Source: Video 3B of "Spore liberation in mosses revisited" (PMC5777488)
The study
The authors film the humidity-driven movements of the spore capsule of the moss Brachythecium populeum, and of the teeth around its mouth (the peristome: an outer and an inner ring), and relate them to tooth anatomy and spore release.

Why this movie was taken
Most of the other films follow a single tooth or an isolated tooth layer; this one follows a whole capsule. The capsule was first hydrated in distilled water in a Petri dish, then left to dry under incident light at room conditions (25 ± 1 °C, relative humidity 39.5 ± 2 %). It is a single side view in natural colour through a stereomicroscope, with no stain or fluorescent marker. The capsule mouth with the teeth is at the upper right, the stalk end at the lower left; the metal object at the lower left is probably the tweezers holding the sample. Recorded at 0.1 frames per second (one image every 10 s); the caption gives time lapse × 40. No clock or scale bar is visible in the frames supplied. The companion Video 3A shows hydration.

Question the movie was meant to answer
Do the shape of the whole capsule and the position of its outer teeth change during drying, and if so how and when?

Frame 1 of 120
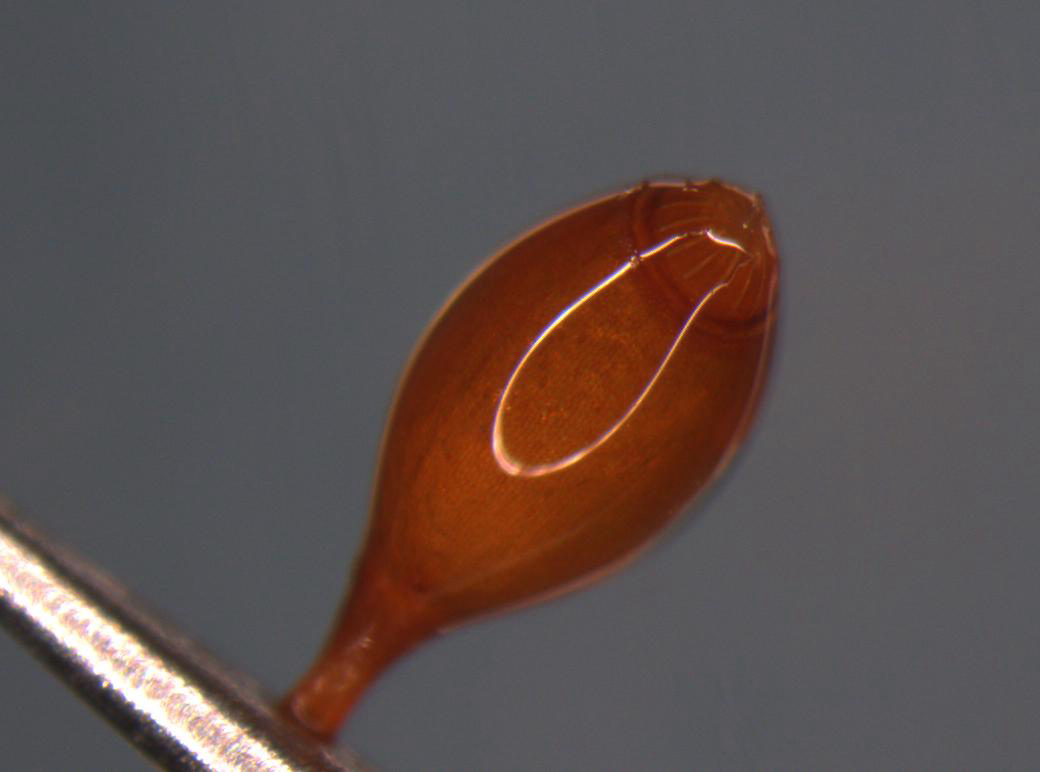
The spore capsule of *Brachythecium populeum* is an urn of cells on a stalk, with a mouth ringed by two sets of teeth: sixteen outer teeth in mosses of this type, around a thinner inner ring. Mature teeth are dead, built from remnants of cell walls, so they move without metabolism or turgor. In other mosses, the layers of each outer tooth take up water and swell unequally, so wetting and drying bend it and open or close the mouth over the spores. The urn wall can also change shape as its cells lose water. This experiment lets a soaked capsule dry in fairly dry air, to learn whether wall and teeth both move, and in what order.

At the start the capsule is fully hydrated. The urn looks plump and smoothly convex, with no folds or furrows, but a pale, translucent margin along its lower flank suggests that part of this outline is a coat of water with the wall lying inside it. The outer teeth are closed: beyond the dark rim they lean together into a blunt dome, with fine lines between them converging toward the tip. The glossy highlights, running almost unbroken from urn onto teeth, also fit such a water film, which probably must evaporate before the walls themselves start drying. The inner teeth and spores cannot be distinguished.

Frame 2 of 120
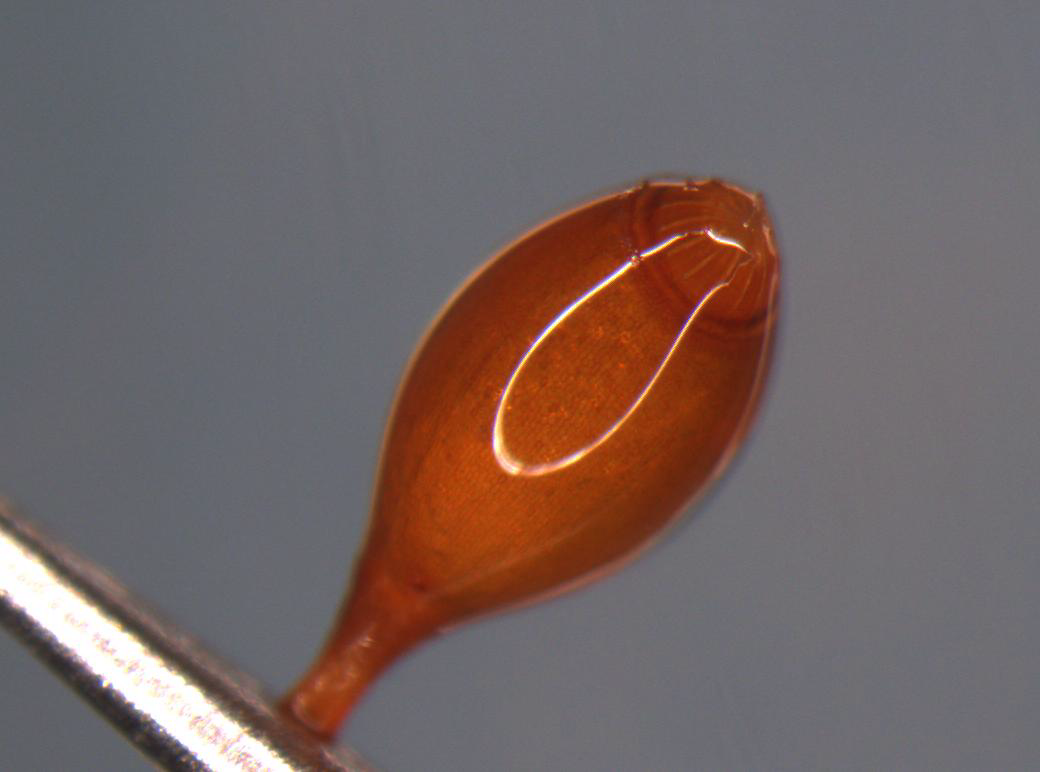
The capsule has not visibly begun to move. Its wall keeps the same plump, unfolded outline from stalk to rim, and the outer teeth still lean together into the closed dome, with their tips and the lines between them where they were. The whole scene, background and metal included, is brighter, so the lighter brown of the urn reflects exposure or lighting and not drying of its wall.

Water is presumably already evaporating, but one frame step, about 10 s if each frame is one recorded image, is too short for the loss to show as shape. The glossy surface persists unchanged, which fits the earlier suggestion that a remaining water film is keeping the cell walls beneath it saturated. While those walls stay wet, neither the urn nor the layers of the teeth should shrink, so this stillness does not yet show which of them responds first.

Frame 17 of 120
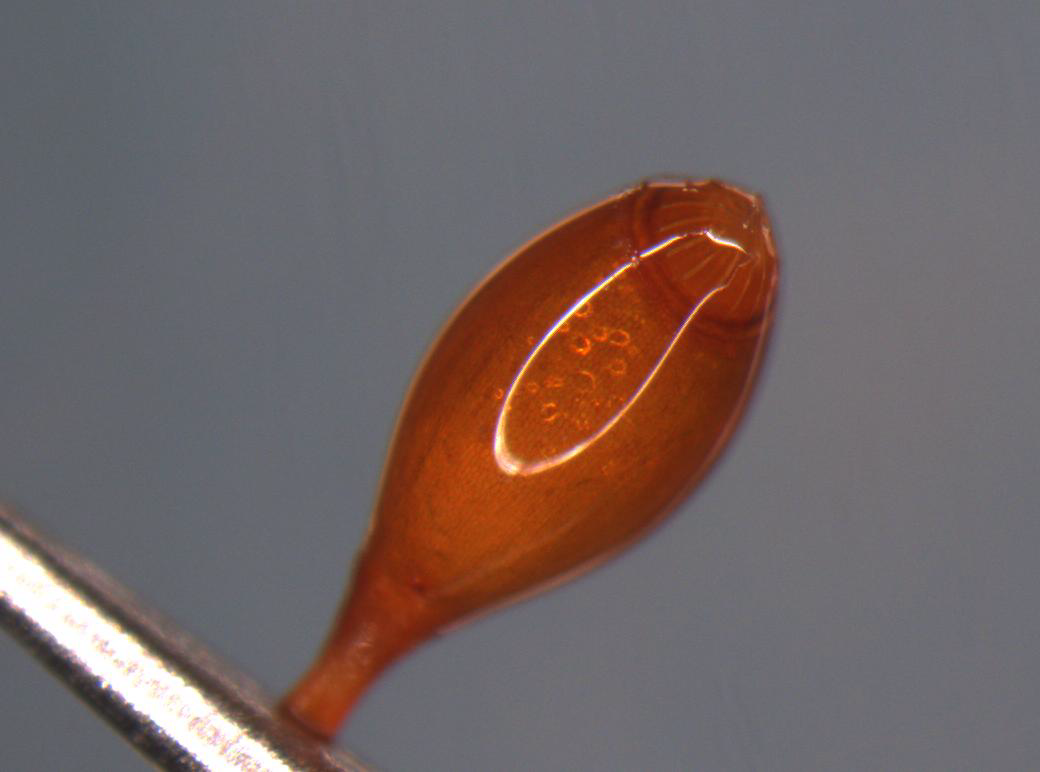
The capsule is losing water, but mostly, it seems, from the film around it and not yet from its wall. Its outline narrows by about 8% at the widest part, most clearly on the lower side, and the pale translucent margin on that flank thins at the same time. The fine pattern of the wall itself hardly closes up: not measurably near the base, and by about 5% across mid-urn, some of which may be only the water acting as a weaker lens as it thins. A small contraction of the wall therefore remains possible but is not shown. The outer teeth keep their closed dome, with bases and tips in place.

Beneath the glossy surface, faint specks swell steadily into bright-edged rings, each holding its position. They are probably gas bubbles growing inside the urn or just under its wall, as water leaves and air enters or dissolved gas comes out under the warm light. Droplets or shrinking clumps of contents are less likely but not excluded. They show best within the looped highlight, so others may go unseen elsewhere.

The teeth, probably still saturated, have no reason to bend yet.

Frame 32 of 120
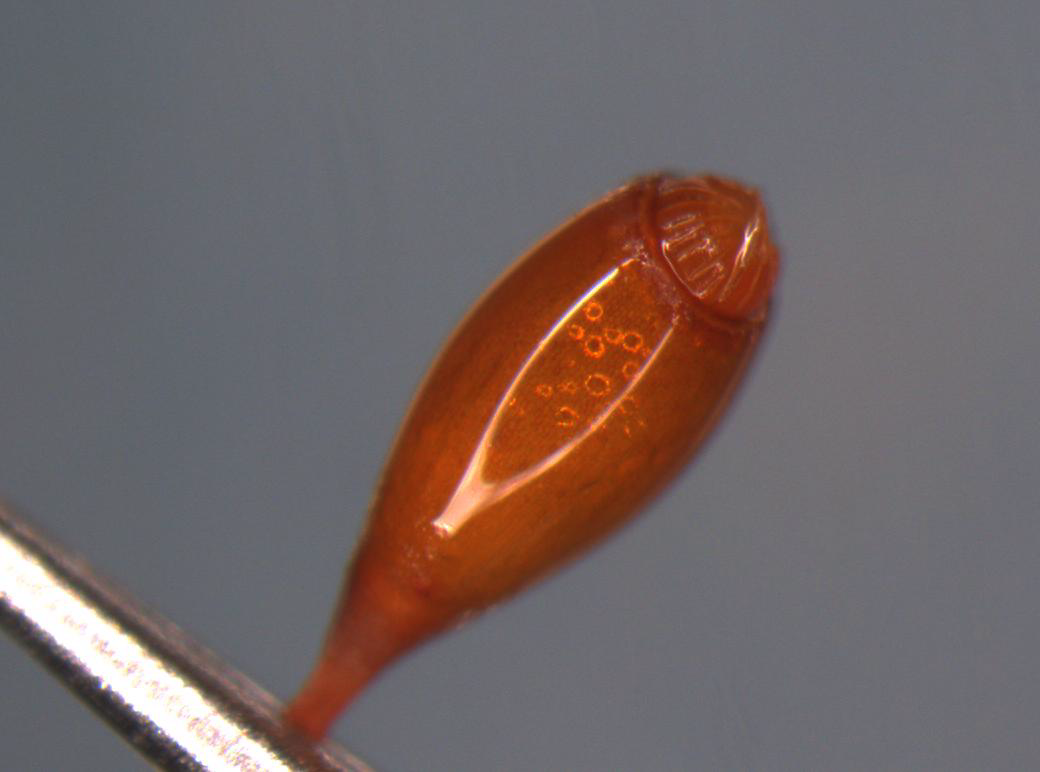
The teeth have lost their shared water film, and the coat around the urn keeps thinning. After a quiet start, the film breaks quickly at the rim: the continuous gloss from urn to teeth splits, and a rough, dull band appears at the junction. The remaining film over the dome retreats in patches, exposing separate ridged teeth with grooves between them. This supports the film suggested earlier; the last water probably lingers in those grooves by capillarity. The teeth stay folded in a closed dome, so their layers are probably still too wet to bend.

The capsule's outline has slimmed by about another 9% on both flanks with little loss of length. The rings and the wall pattern keep nearly the same spacing and the pale margin is gone, so most of this slimming is probably water leaving the surface and any contraction of the wall is small. The neck tapers more gently into a thinner stalk, perhaps for the same reason. The urn's unbroken gloss may now come from a smooth outer wall or cuticle rather than free water. The rings inside are larger and sharper but keep their arrangement, fitting gas bubbles expanding as liquid leaves, though their identity remains unproven.

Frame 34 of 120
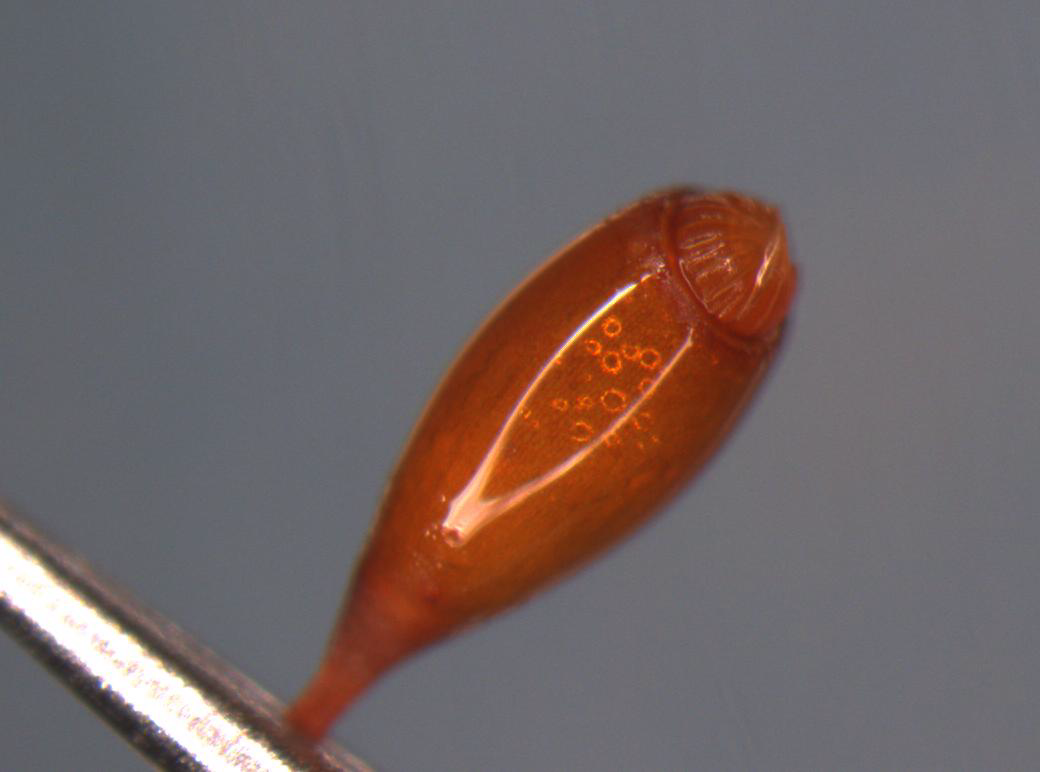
The whole capsule swings by a few degrees about its held stalk, while wall and teeth keep almost the same shape. The urn, rim and bubble-like rings turn together in even steps, toward the lower flank, and the stalk stays put where it meets the metal. The turn therefore probably comes from the stalk or neck: if its cell walls dry and shorten more on one side, a small bend at the base carries the mouth through a wide arc. Moss stalks are known to bend or twist with humidity, but a slip in the grip, or release of water that had clung around the stalk, would look much the same here.

The outer teeth ride along, still folded in the dome, so their shift in position is not opening. Their ridges stand out a little more, consistent with the last film thinning in the grooves. The rings hold their spacing and size, so any further loss of water from the urn is too small to see over this short interval.

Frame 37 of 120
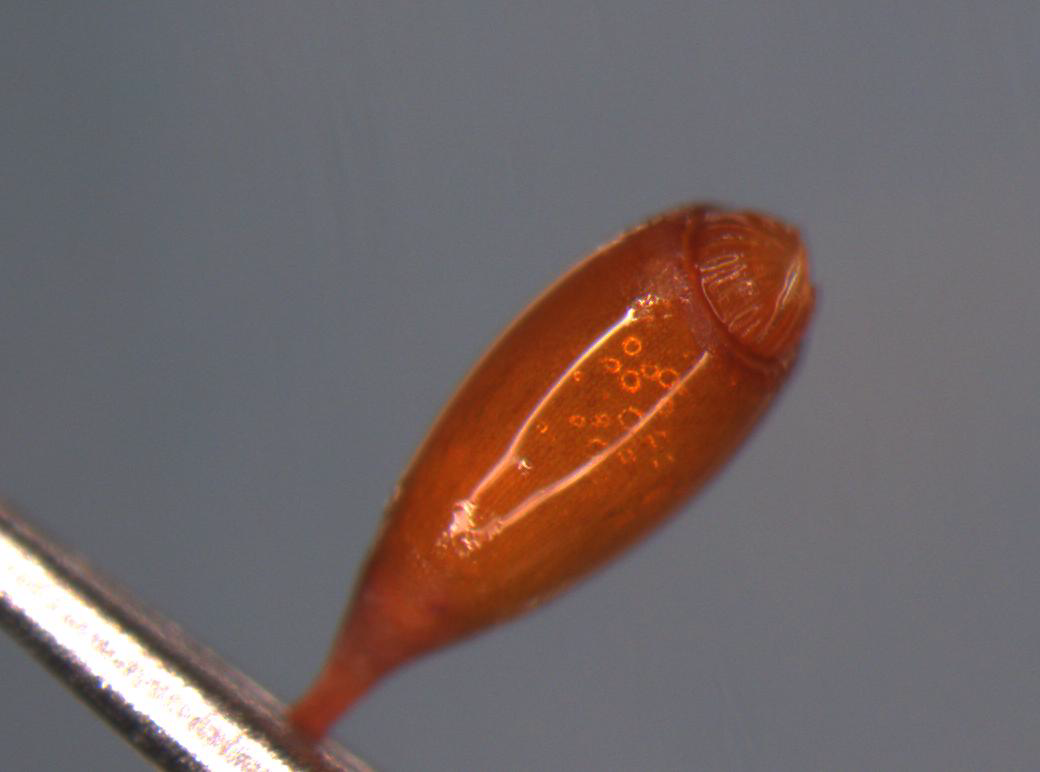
The urn surface is now losing its smoothness, starting near its two ends, while the teeth stay closed. Step by step, the even gloss breaks into fine glints just behind the rim and at the taper toward the neck, and the dull band below the mouth widens. A small new glint appears on the mid-urn wall and enlarges, kinking the highlight beside it. A thinning water film could be exposing the relief of individual wall cells, or the drying outer walls could be starting to pucker. This weakens the earlier suggestion that the gloss came from a smooth wall or cuticle: at least part of it was probably free water.

The capsule keeps swinging toward its lower flank, in slightly smaller steps, so whatever drives the stalk or neck is easing. The rings have stopped growing, and some near the lower highlight fade, perhaps only because the reflection shifts over them. The teeth still ride along in their dome, so the urn's surface is changing before they bend.

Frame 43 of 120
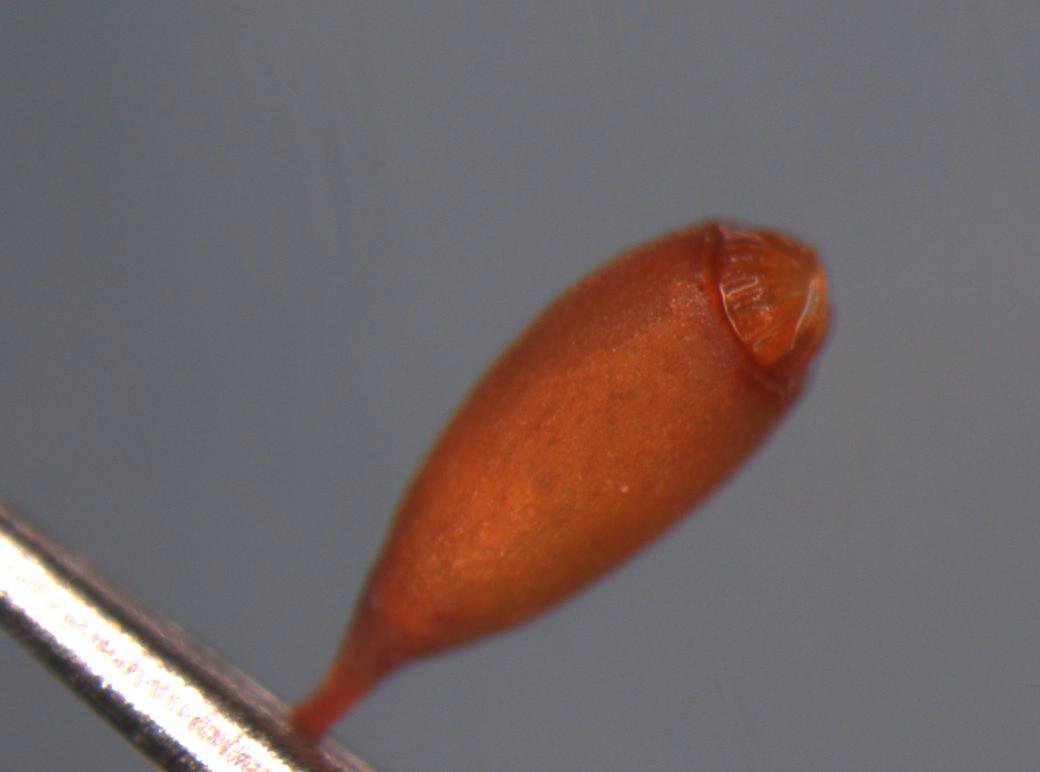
The urn has lost its last free surface water, and its wall is now exposed to dry air. The film frays inward from both ends, its smooth outlines break into glints along the flanks, and within one frame step the gloss vanishes, leaving a matte, finely grained surface, probably the relief of the wall cells. This corrects the earlier idea that a smooth wall or cuticle made the gloss: it was water.

The rings outlast the film, so they were not bubbles within it. They then fade in place over two steps without growing or moving. Probably the drying wall scatters more light and hides them, or the gas spaces merge as liquid withdraws; the frames cannot separate these.

The urn keeps its rounded, unfolded shape, so losing the film has not yet made the wall collapse. The teeth stay closed, with shiny streaks between them suggesting that their grooves still hold water. The capsule's swing continues weakly.

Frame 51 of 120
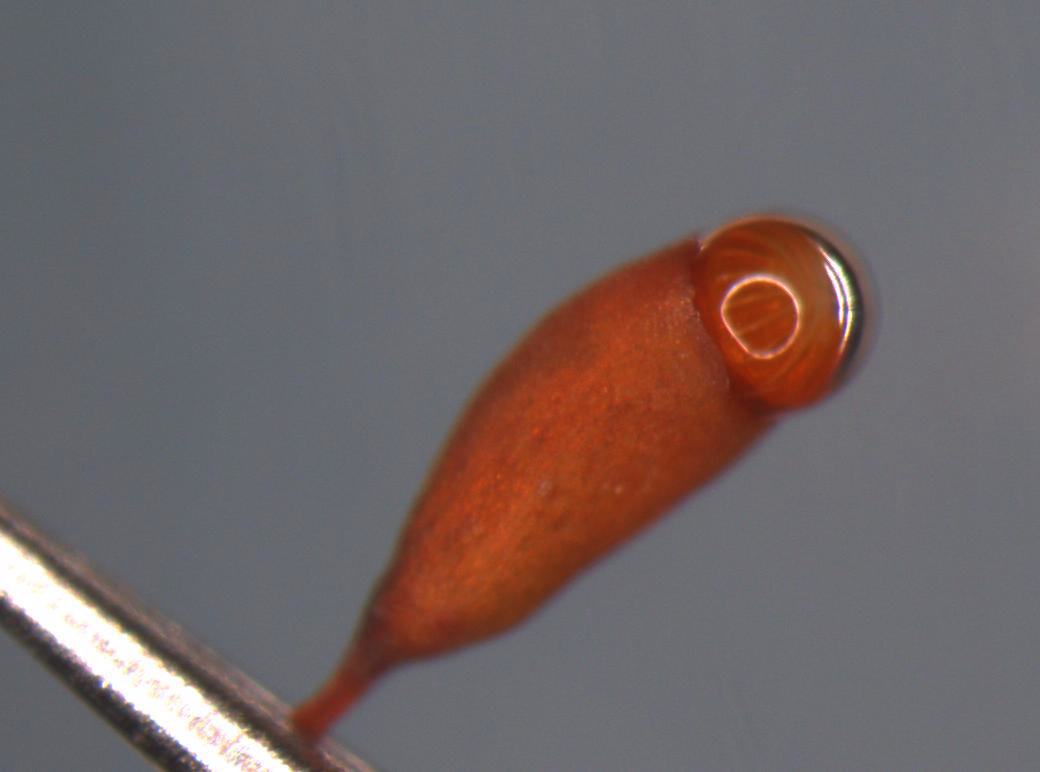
The drying urn now appears to squeeze its own liquid out through the mouth. A bead wells up over the closed teeth, abruptly at first, then grows steadily into a near-sphere held at the rim. Room air this dry would not condense such a drop, and the urn's outer film was already gone, so the liquid most likely comes from inside, through gaps between the teeth.

As the bead grows, the urn narrows and shortens slightly, its lower flank flattening while the rim keeps its width. This time the wall itself contracts: its surface pattern closes up by about 12% across the urn and 3% along it. The volume enclosed by urn and bead together, estimated from the outline, falls only about 6%, as expected if liquid is mostly moved from one to the other. Expanding gas inside could also push liquid out, but alone would not explain the narrowing.

The teeth, seen through the drop as converging lines, remain closed. They have been rewetted from within, which probably delays their bending while the urn already shrinks.

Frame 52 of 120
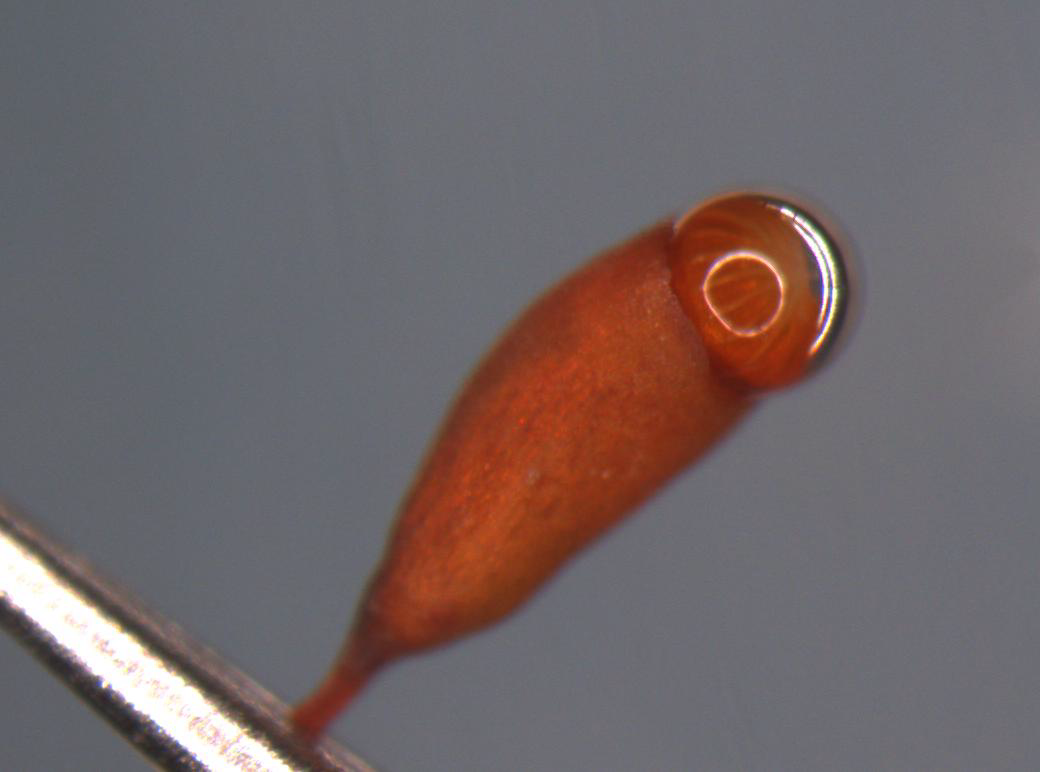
The capsule now bends back toward its upper flank, reversing its earlier swing. The urn and mouth tilt by about three degrees in one frame step, while the stalk stays put at the metal and the neck junction barely moves. The hinge therefore lies mainly at the neck or lowest urn wall, so a slip in the grip is unlikely for this movement. Probably drying now shortens the upper side of the neck more. A redistribution of liquid inside or a shift in the load of the bead could also contribute.

The bead stands slightly farther out from the rim, so liquid probably continues to leave the urn. The lower flank is a little straighter, as if that wall yields more easily than the still-convex upper one, but any narrowing is slight.

The outer teeth, visible through the drop, remain closed and immersed. They move only because the whole capsule tilts, so this is not opening.

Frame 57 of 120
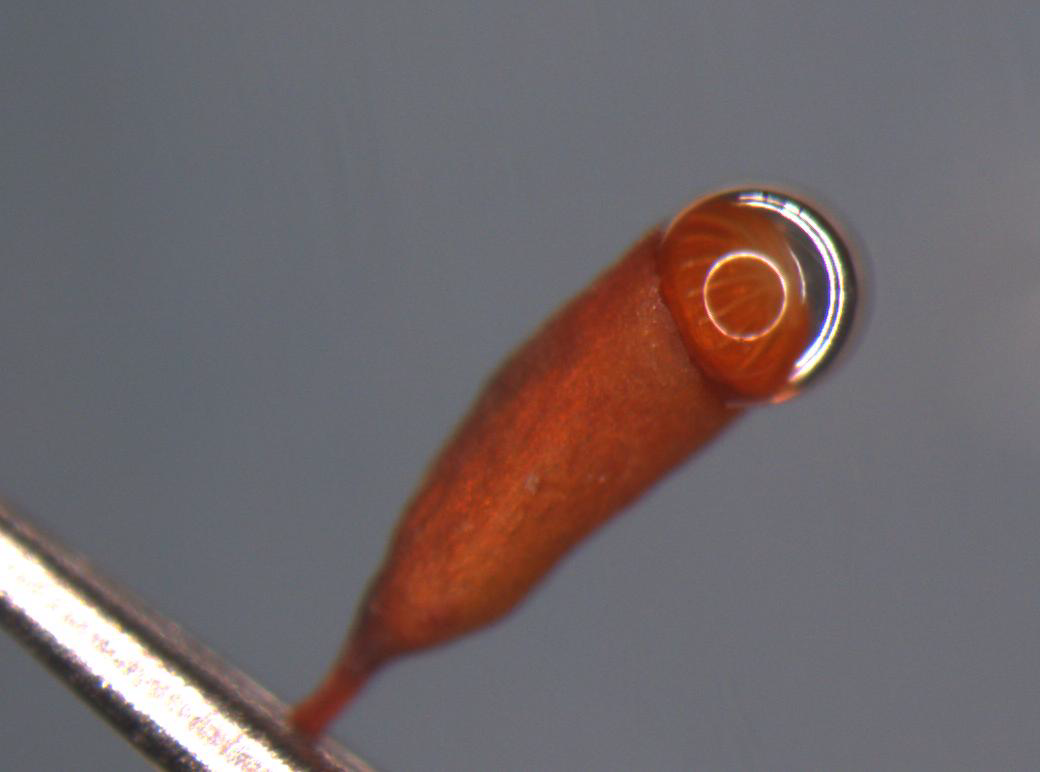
The urn keeps wringing itself out, and its upper wall is now giving way as well. The upper flank, still a smooth arch in the last note, flattens steadily toward the mouth and leaves a blunt shoulder at mid-urn, while the lower flank turns slightly hollow. The urn narrows by about 12% at its middle in less than a minute, but the rim draws back toward the neck by only about 2% of the urn's length and keeps nearly the same width, so the rim cells are probably stiffer than the wall below.

The bead enlarges over the same steps, with a wider clear cap beyond the teeth. Liquid must therefore be leaving the urn faster than the bead evaporates, which strengthens the case that shrinking walls drive it out.

The brief bend toward the upper flank has nearly stopped, so it was a short episode and not a steady drift of the neck. The outer teeth remain immersed and converging: the wall has changed shape well before any visible opening.

